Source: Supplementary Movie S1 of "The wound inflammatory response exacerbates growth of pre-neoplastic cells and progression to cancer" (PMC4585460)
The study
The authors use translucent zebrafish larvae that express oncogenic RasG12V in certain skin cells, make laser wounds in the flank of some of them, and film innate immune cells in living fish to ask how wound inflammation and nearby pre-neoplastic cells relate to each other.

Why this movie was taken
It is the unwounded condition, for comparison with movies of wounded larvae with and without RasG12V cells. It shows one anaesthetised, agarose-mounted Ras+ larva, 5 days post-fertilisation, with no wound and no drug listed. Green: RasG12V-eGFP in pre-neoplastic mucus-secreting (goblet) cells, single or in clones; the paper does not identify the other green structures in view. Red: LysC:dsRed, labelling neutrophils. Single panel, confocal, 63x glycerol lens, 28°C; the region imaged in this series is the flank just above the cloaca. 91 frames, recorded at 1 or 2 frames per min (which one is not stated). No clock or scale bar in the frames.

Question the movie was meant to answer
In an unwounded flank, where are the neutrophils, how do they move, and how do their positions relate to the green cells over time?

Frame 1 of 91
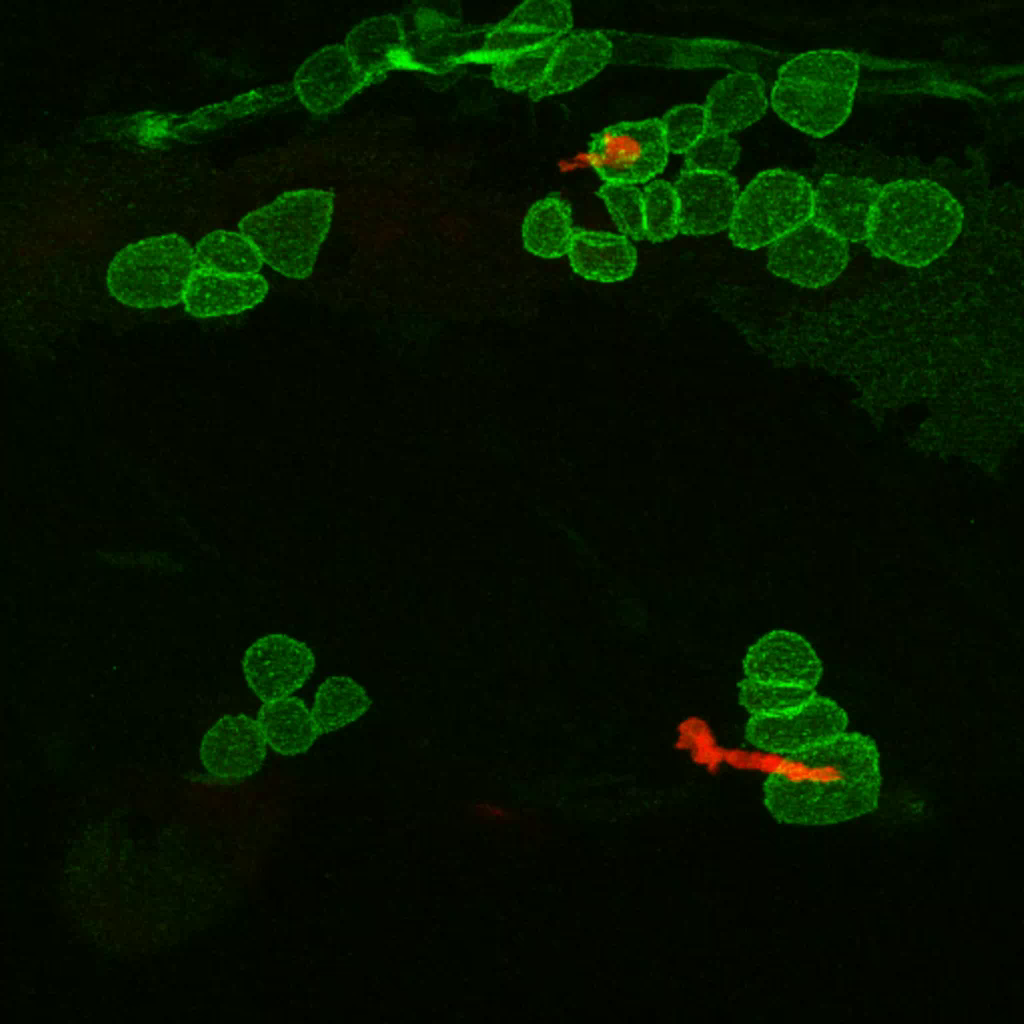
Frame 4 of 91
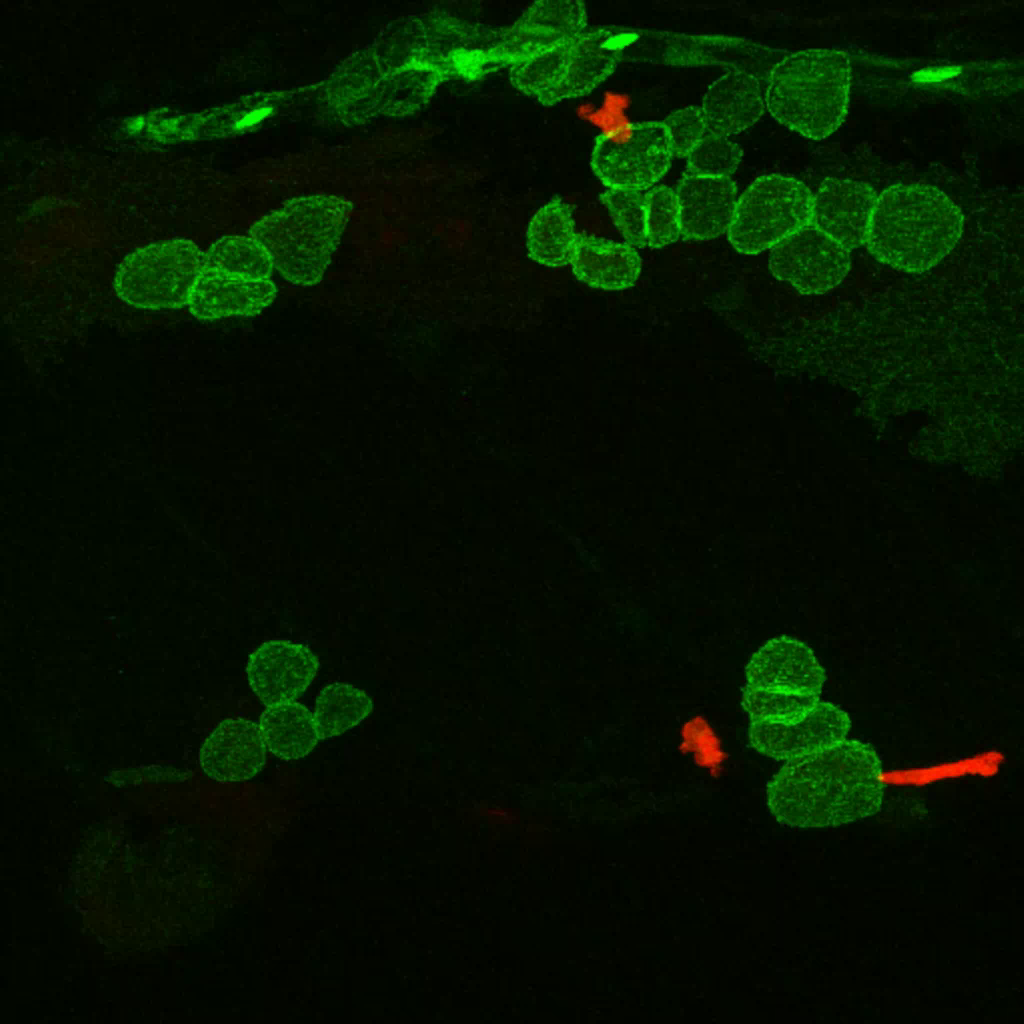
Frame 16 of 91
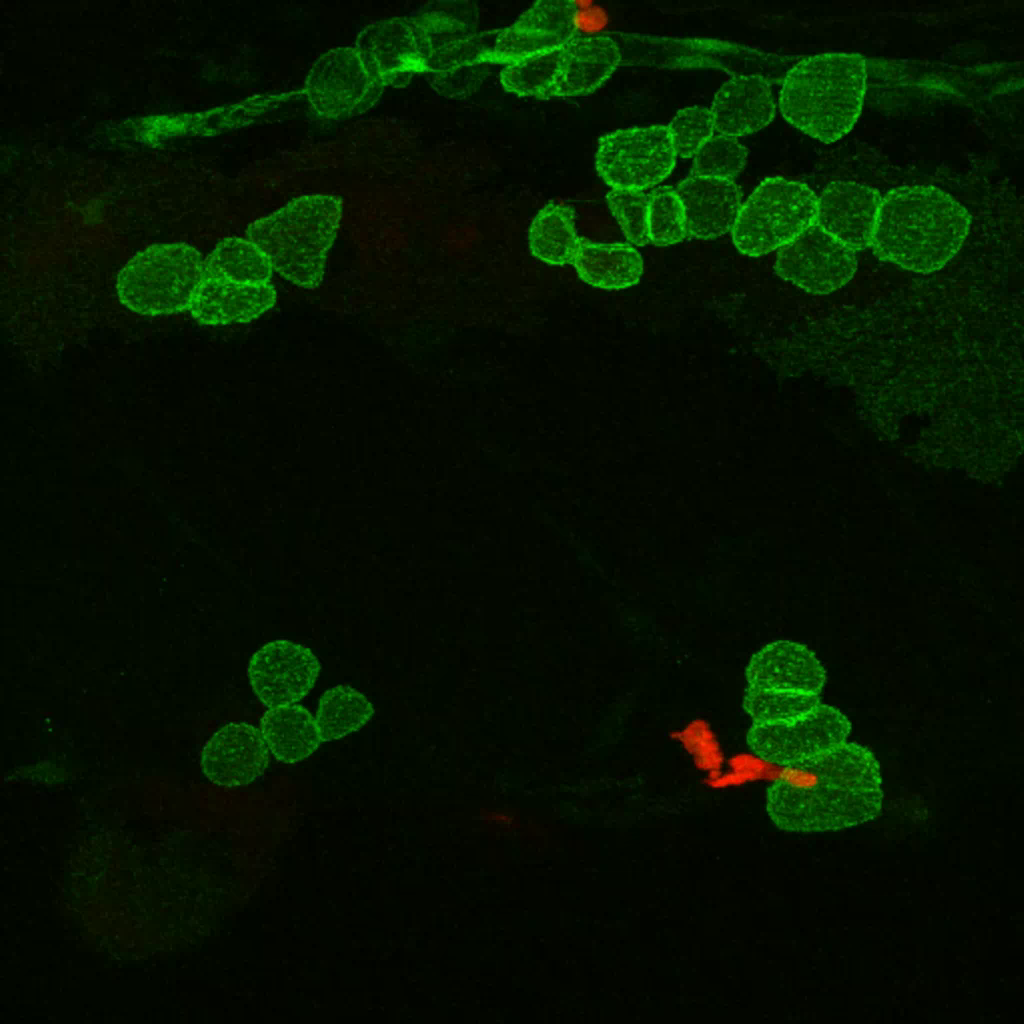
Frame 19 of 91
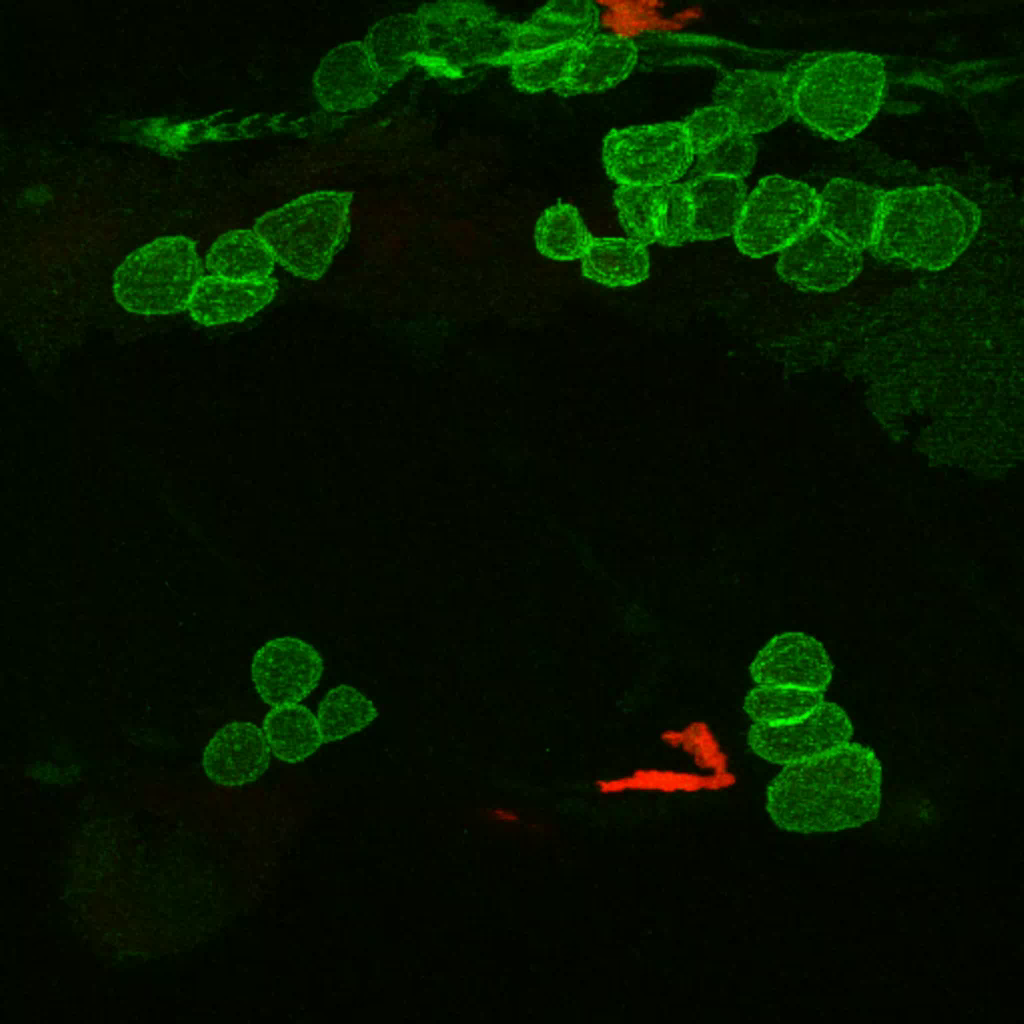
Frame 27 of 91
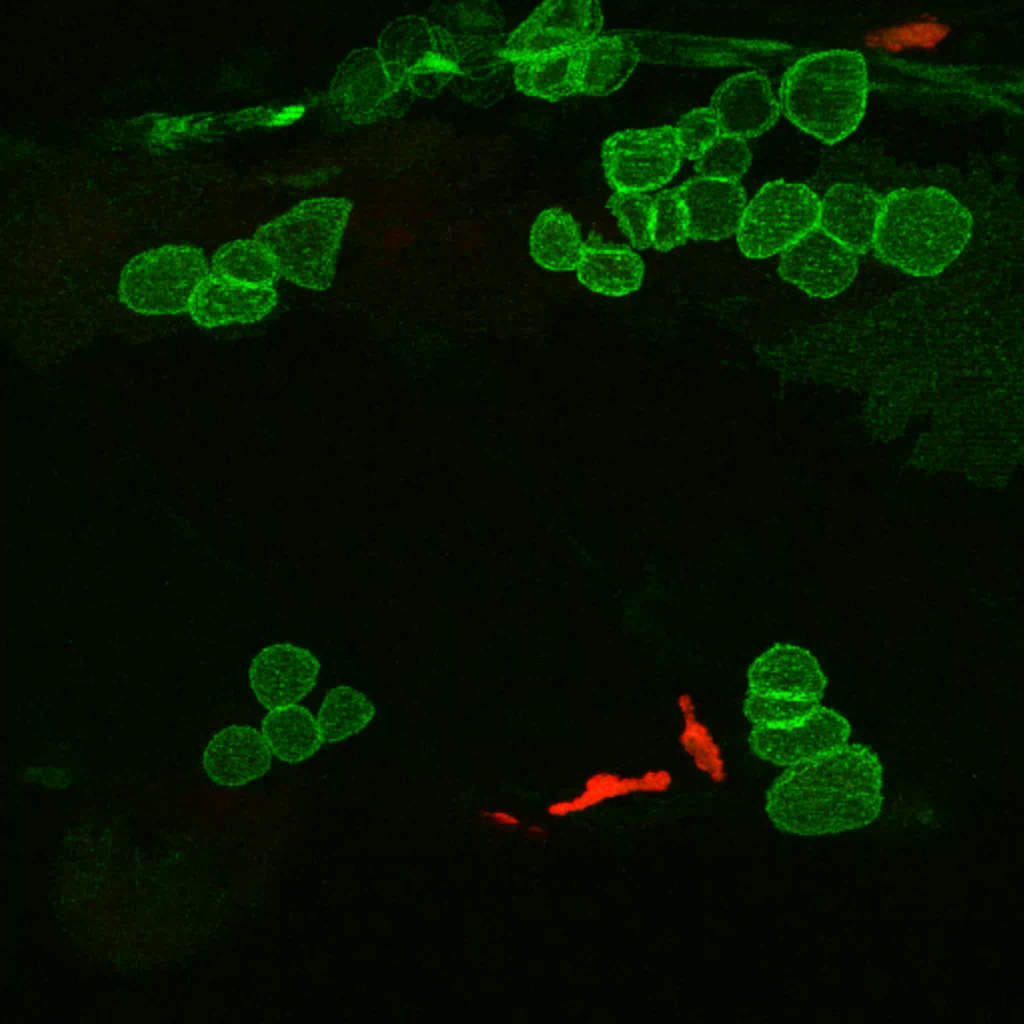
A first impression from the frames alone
One neutrophil changes from straight shuttling to working around the margin of one RasG12V cell. Seen: the same neutrophil makes three straight crossings with reversals. Around frames 55-57 it bends sharply at the RasG12V cell's border. It then loses its rod shape, becomes lobed and stays at that cell's margin to the end, with no further straight run. Known: neutrophils can reverse polarity, and earlier work reported frequent turning and dwelling at RasG12V clones. Inference: the change could mark a newly released local cue, a switch from scanning to local search, or escape from a narrow channel or vessel into looser tissue. The last option would explain why speed, shape and path change together. Against strict confinement, the cell already shows ragged lobes off the straight line around frames 29-31.

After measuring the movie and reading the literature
Patrolling neutrophil leaves its track at Ras cells
In one unwounded zebrafish larva, one white blood cell runs back and forth along a straight line past a group of pre-cancerous skin cells and, on the fourth of four passes, turns off the line and creeps around the group, which resembles behaviour already published for this fish line; the cause is untested.

One neutrophil in one unwounded larva left a straight line on one of its four passes of a RasG12V clone. Whether the clone caused this cannot be tested here: it needs an unwounded control-eGFP or Ras-negative movie, depth stacks and a hydrogen peroxide sensor, and none is available.

What is seen is clear. The cell made four straight runs (frames 1-4, 9-19, 33-42, 51-56), net distance nearly equal to path length, with peak steps of 16-22 um per frame; its centroids to frame 54 fall on one line with 1.3 um scatter. At frames 55-57 it bends at the clone, climbs beside a resting neutrophil, then rounds the large goblet cell and stays within about 2 um of it to the end. Fast runs stop and the median aspect ratio falls from 5.0 to 3.3.

Several measurements speak against a simple reading. The median step is the same before and after (2.50 and 2.58 um). Before the turn the cell moved faster near the clone than away from it, and it paused for long spells elsewhere. It became lobed about 22 um from the clone at frames 23-33 and was slender again at frame 75. Three passes brought no stop, and frames 58-66 were spent at a neighbouring goblet cell. So the change is in path and in the loss of fast runs, not a general slowing or a clone-specific shape.

The line may be a physical route, but its anatomy is unknown. Red bleeds into green, and a green-only cell moving nearby lies 3.5-9.3 um off the line. A fall in red level after the turn fits a change of depth without proving it. Frame 91 is a truncated stack and cannot settle depth.

The source paper plots this very track in Fig 2B' and says neutrophils stay briefly at clones before moving on, but does not describe the switch. Supplementary Figs S1 and S6 add no tracks. Feng 2010 describes the behaviour for groups of cells: straight patrol in controls, turning and lingering at V12RAS cells, and no turning off after DPI (PMC3001901).

I read this as a single-cell example resembling known diversion (about 0.45), with a change of tissue layer (0.3) or chance run-and-pause movement (0.18) as rivals. The other three movies are wounded or drug-treated, so none shows a repeat and none serves as a control. The only fresh point, three ignored passes before the fourth, is one event.

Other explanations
(1) Leaving a corridor into another tissue layer without a new cue, about 0.3. For: path and loss of fast runs change together; mean red falls from 185 to 153 with the resting cell steady; later path overlaps a ventral strip holding other red cells; PMC12889812 reports slower, more confined movement in epithelium than beneath it. Against: projections only; frame 91 cannot decide, since both the ventral strip and a line at the left vanish; no corridor was identified. Compatible with diversion by the clone.
(2) Ordinary run-and-pause movement that happens to turn at a clone, about 0.18. For: pauses at 20-34 and 44-47 away from the clone, and unchanged median step. Against: only this bout leaves the line, and it lasts 35 frames.
(3) Attraction to the resting neutrophil or another passing cell, about 0.06. For: it lies beside the resting neutrophil at frames 58-66. Against: it passed that cell earlier and later moved away from it.
(4) Artefact (drift, swap, splice), about 0.01, truncated frame 91 apart.
A newly released pulse such as hydrogen peroxide is one version of the main explanation and is untested.

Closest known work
PMC3001901 (Feng 2010; passages opened), nearest. Same: LysC:DsRed cells and V12RAS cells in the unwounded larval flank; controls patrol the horizontal myoseptum in straight paths (meandering index 0.93); with V12RAS cells they are distracted, turn, change direction more often (0.55), slow and make contact; elsewhere in the paper 0.28 and retention about 59 min; in DPI-treated larvae they no longer turn off the myoseptum. Left as new: only that this one cell passed the same clone three times before turning off, on a line whose anatomy is unknown.
PMC12889812 (passages opened; a 2026 preprint, later than the movie): skin neutrophils are slower and more confined in epithelium than below it; no Ras cells in the passages read.
PMC4585460 (source; passages opened): plots this track.
PMC8891495, PMC4221567, PMC7226149: search results only, not opened.

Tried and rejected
1. Change in step size at frame 55: median unchanged (2.50 against 2.58 um, p = 0.88); 'slows down' narrowed to 'no more fast runs'.
2. Slowing near the clone before frame 55: came out the opposite way.
3. A green-only cell moving to and fro at the left as proof of a shared route: withdrawn. Its red is 3-7 against a background of 2, but it lies 3.5-9.3 um off the extrapolated line.
4. Faint green along the line as a labelled channel: rejected; red bleeds into green (35.6 in the resting neutrophil, 12.2 nearby) and only a diffuse ventral haze remains once red pixels are excluded.
5. Frame 91 as a depth test: inconclusive.
6. A second neutrophil in the upper cluster (frames 53-86) that lingers at one goblet cell at 64-72: too dim and interrupted to count as a repeat.
7. S2-S4 as controls: unsuitable.

